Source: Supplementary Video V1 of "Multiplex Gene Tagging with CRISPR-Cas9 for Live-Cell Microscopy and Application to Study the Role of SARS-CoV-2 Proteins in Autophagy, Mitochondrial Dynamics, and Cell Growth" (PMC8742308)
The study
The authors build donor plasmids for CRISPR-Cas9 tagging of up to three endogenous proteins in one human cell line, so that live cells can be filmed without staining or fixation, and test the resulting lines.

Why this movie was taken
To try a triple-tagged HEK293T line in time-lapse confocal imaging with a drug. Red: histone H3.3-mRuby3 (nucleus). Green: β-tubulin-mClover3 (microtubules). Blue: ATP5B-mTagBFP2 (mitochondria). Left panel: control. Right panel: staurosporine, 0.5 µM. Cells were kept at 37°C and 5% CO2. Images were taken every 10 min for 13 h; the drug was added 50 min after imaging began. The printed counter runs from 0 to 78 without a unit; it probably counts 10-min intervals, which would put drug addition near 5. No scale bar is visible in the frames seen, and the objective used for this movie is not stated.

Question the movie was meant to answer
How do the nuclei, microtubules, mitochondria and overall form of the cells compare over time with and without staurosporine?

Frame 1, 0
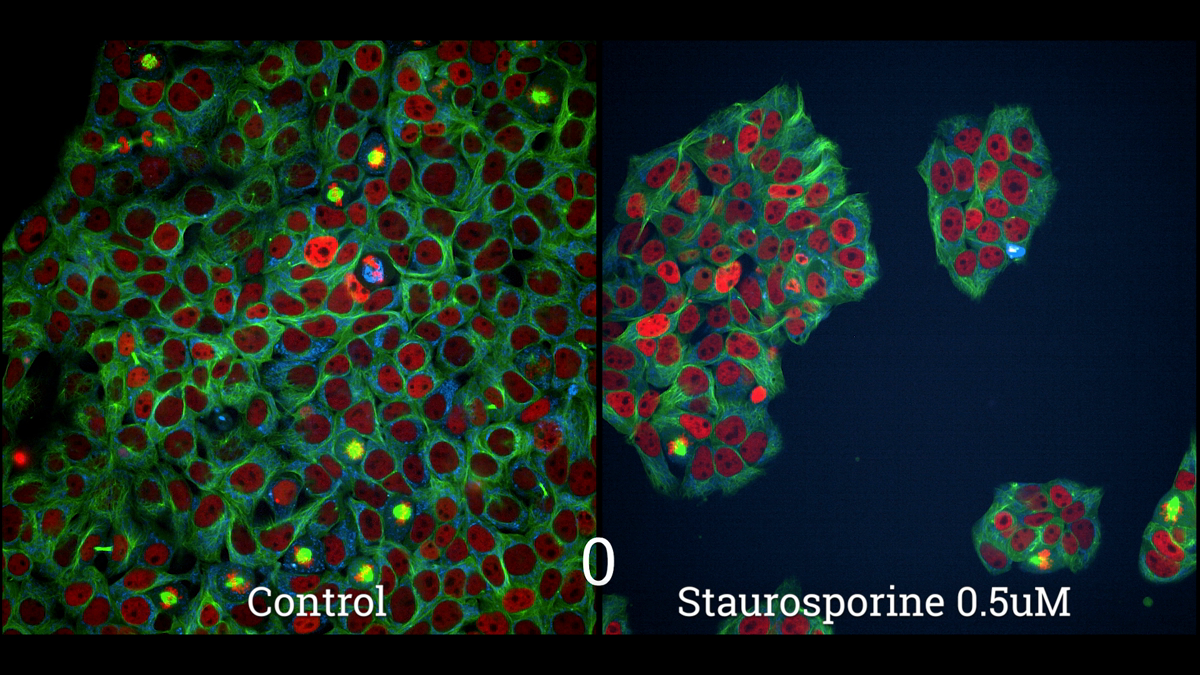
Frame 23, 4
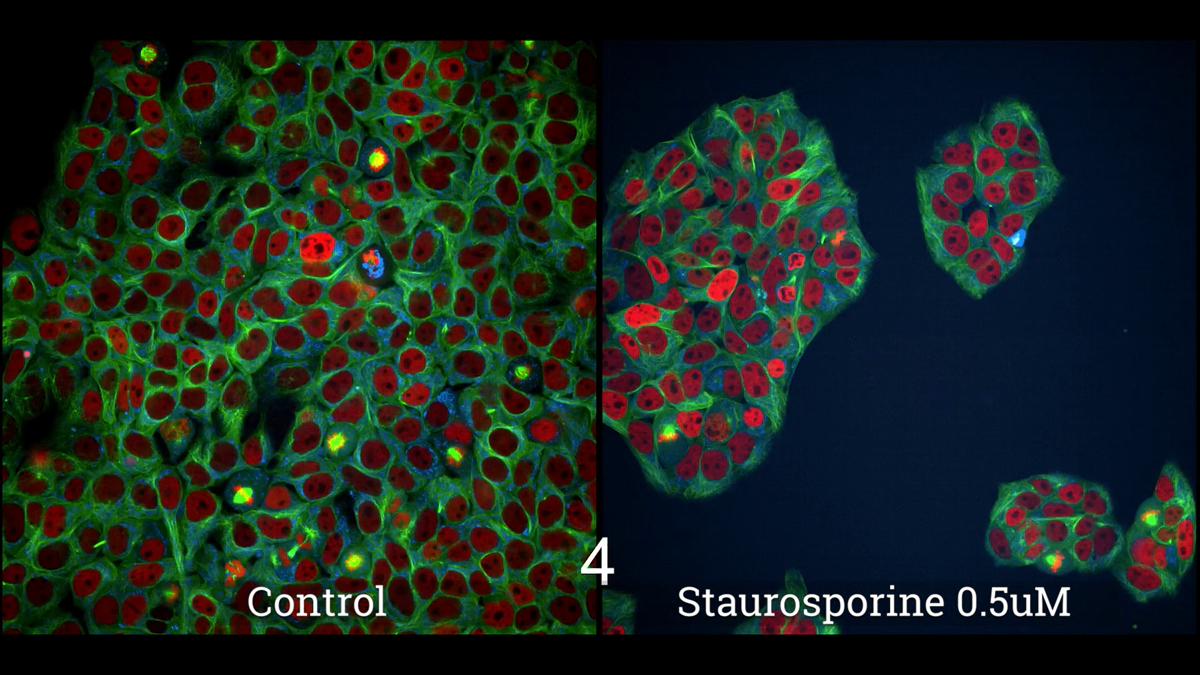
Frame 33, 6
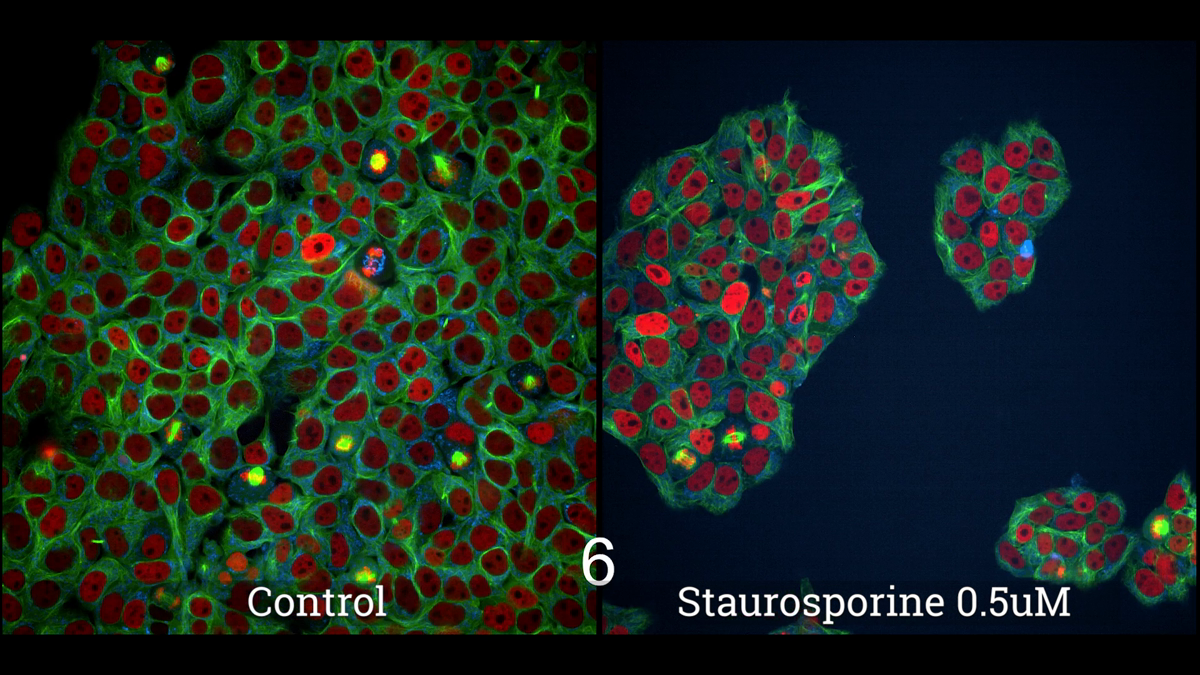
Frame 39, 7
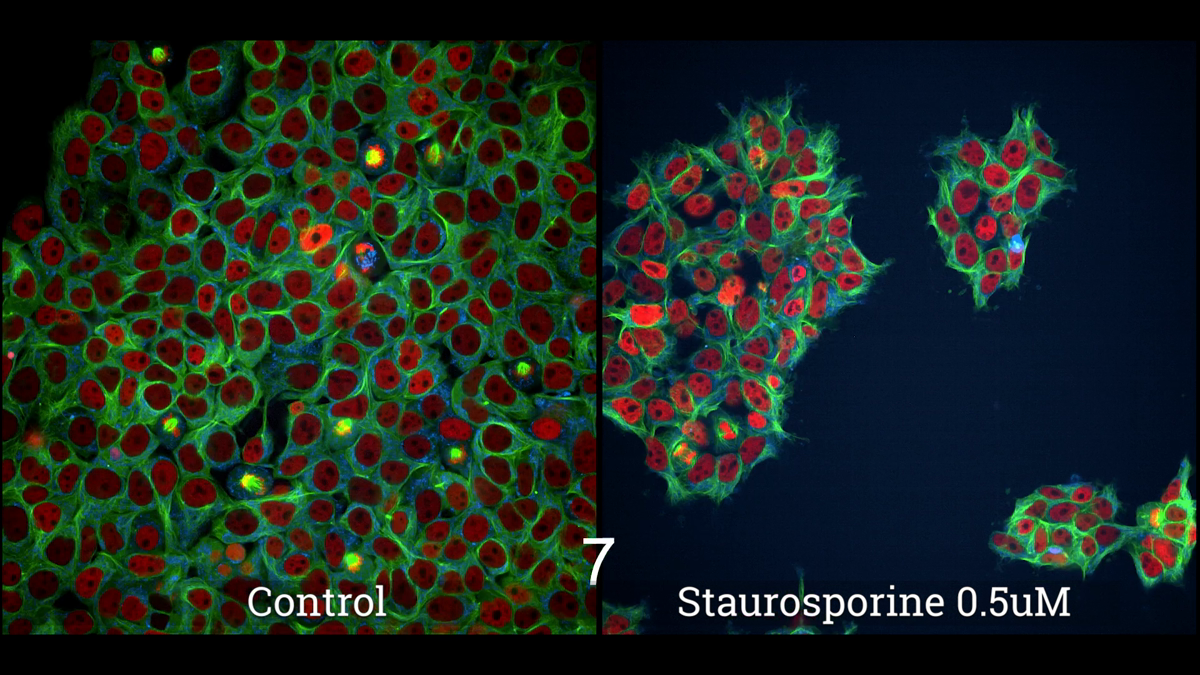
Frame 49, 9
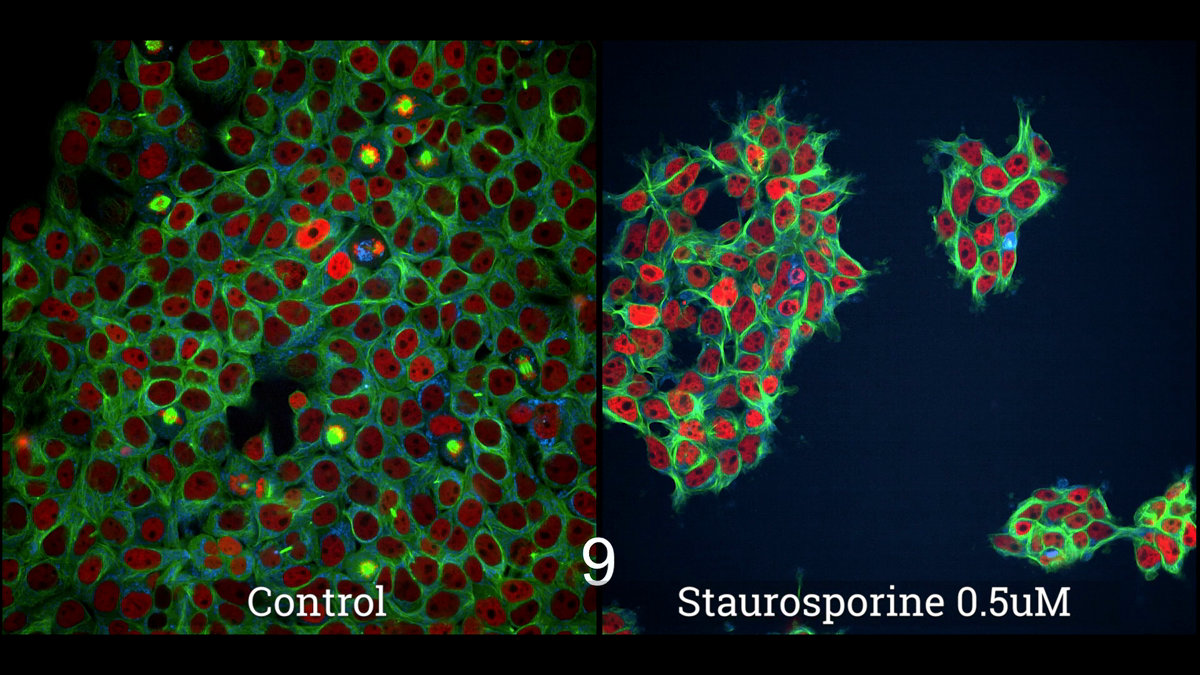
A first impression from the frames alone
Possible cell-in-cell: a hollow H3.3 ring nucleus and an H3.3+ATP5B body lie against a crescent nucleus for most of the movie. Frames: two small, bright, C- or ring-shaped H3.3 bodies lie close together before the drug. One stays a sharp ring around an H3.3-free centre. The other becomes a body carrying both H3.3 and ATP5B signal with little tubulin. By about frames 193-277 a larger nucleus is bent into a crescent around both, and tubulin outlines the group. The mixed-signal body fades at about frames 361-397. Established: engulfed cells often push the host nucleus into a crescent, and mClover3 is more acid-sensitive than mRuby3 or mTagBFP2. Inference: these may be corpses or internalised cells in an acidifying compartment, which would lose tubulin signal while keeping the other two. The structure predates the drug, so staurosporine did not start it, but the drug may affect how it is digested. The earlier notes do not describe it.

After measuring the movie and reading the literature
One nested nucleus leaks after staurosporine, its partner stays sealed
In one group of cells, one of two small bright nuclei pressed against a larger nucleus filled with mitochondrial-tag and tubulin signal soon after staurosporine and stayed that way for hours while its ring-shaped neighbour did not, which looks like one cell dying in place, though whether it lay inside another cell was not tested.

What could not be tested comes first. This is one group of cells in one optical plane, with no membrane, pH or death marker. Engulfment, death and a causal role for the drug are therefore inferences.

Before the drug, two small bright H3.3 bodies lie beside one elongated nucleus in the inner right part of the large island. They stay together for nearly the whole film. The first reader was right that one becomes a hollow ring, that the other carries ATP5B signal, and that a large nucleus ends up capped over both, with tubulin around the group. At frames 231-279 the rim covers 89-99% of directions, but no matched test was run on ordinary cells.

The reading needs two corrections. First, the sustained mixed signal follows the drug. At frame 33, ten minutes after the stated drug time, the upper nucleus reads G24 B53, near live nuclei. By frame 55 it reads G65 B119, with live medians near G30 B42. The blue rise is the strong part: the live 90th percentile is only 53-66. The green rise is weaker evidence, since the live 90th percentile (65-97) overlaps it, and frames 1-12 already read G54-71 and B63-77, perhaps because the body was small and partly out of focus.

Second, acid loss of mClover3 is not supported. The body has no filaments, but its diffuse green stays about 74-85 over some six hours while blue holds near 132-151. Acid quenching should have lowered green relative to blue. The even spread of all three tags fits loss of compartments. The ring nucleus, as bright or brighter in H3.3, keeps low green and blue through frame 364, which argues against bleed-through. Its green rises at frames 385-407, when the group is leaving focus, so how it ends is unknown.

I favour a tightly nested group in which one of the two small-nucleus cells dies in place (about 50%), with true engulfment about 25%. Adjacent cells without nesting, or one multinucleate cell with a ruptured small nucleus, remain possible.

In V1, no second convincing case was found in the drug panel; the nearest is blue debris over nuclei. Four of five control tracks were not inspected one by one. V2-V4 cannot test it; one V4 crop has nested-looking cells. The paper's text passages and Figure 3 report only cytoplasmic fragmentation and apoptotic bodies; its supplementary PDFs were not opened. Crescent outer nuclei and inner-cell apoptosis are known. What is left is a single example of one nucleus changing and its partner not, soon after drug.

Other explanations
1. Side-by-side or stacked cells, one dying of ordinary staurosporine toxicity, no nesting (about 32%). For: islands contract and pack within 20-40 min of drug; no z-stack. Against: near-complete rim and capped nucleus at frames 231-279.
2. One multinucleate cell with abnormal small nuclei, one of which ruptures (about 13%). For: lumpy, bright, paired nuclei at frames 12-28. Against: a tubulin rim lies between the large nucleus and the pair at frames 215-279, and rupture alone would not make blue exceed the surrounding cytoplasm.
3. Autofluorescent debris or an already dead corpse (about 3%). For: G and B above the live median in frames 1-12. Against: live-like exclusion at frame 33 and in single-channel views.
4. Bleed-through, scaling, repeated frames or focus (about 2% for the onset). Against: the brighter ring and live nuclei gain no matching blue. Focus is the likely cause of the late fade.
Sister-cell origin is compatible with any of these and cannot be tested because the film starts too late; two mitotic cells followed in the same panel gave no such picture.

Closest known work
Nearest opened: PMC7822940 (passages), keima pH imaging of entotic vacuoles in MCF7, MCF10A, SW480/E and MM231/E. Same: inner-cell fate followed live, with a moderate pH decline before apoptotic inner death and a profound one for entotic death. Differs: a real pH sensor and established engulfment; no staurosporine in the passages read.
PMC5624876 (opened, passages): adherent A431 and MCF7; crescent outer nucleus, one to four inner cells, condensed inner chromatin, late loss of mitochondrial activity. Differs: engulfment shown by electron microscopy; no tagged histone/tubulin/ATP5B leak timing.
PMC9102690 (opened, passages): review, including mitosis-driven entosis in adherent cells, about 1-1.5% of the population.
Abstracts or openings only: PMC10907354, PMC12524069, PMC11059358, PMC6002405. Searches on loss of the nuclear barrier in apoptosis found nothing on target; that such loss occurs is established knowledge.
Left as new: one example in HEK293T in which one of two adjacent small nuclei mixes compartments within an hour of drug and its partner does not.

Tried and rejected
Acid loss of mClover3 as the main account: green does not fall relative to blue. 'The whole structure is independent of the drug': the pair predates it, the sustained mixed signal follows it. Second candidate near (1003,235): blue debris present from frame 1. Control candidate near (376,271): rounded cell with speckled mitochondria. Ring-nucleus count: found the target at only 2 of 15 sampled time points (frames 49 and 76) and mostly picked nuclei with large nucleoli, so it was not used. Rim coverage as proof of engulfment: no comparison on live cells. Late fade as digestion: not separable from leaving focus.

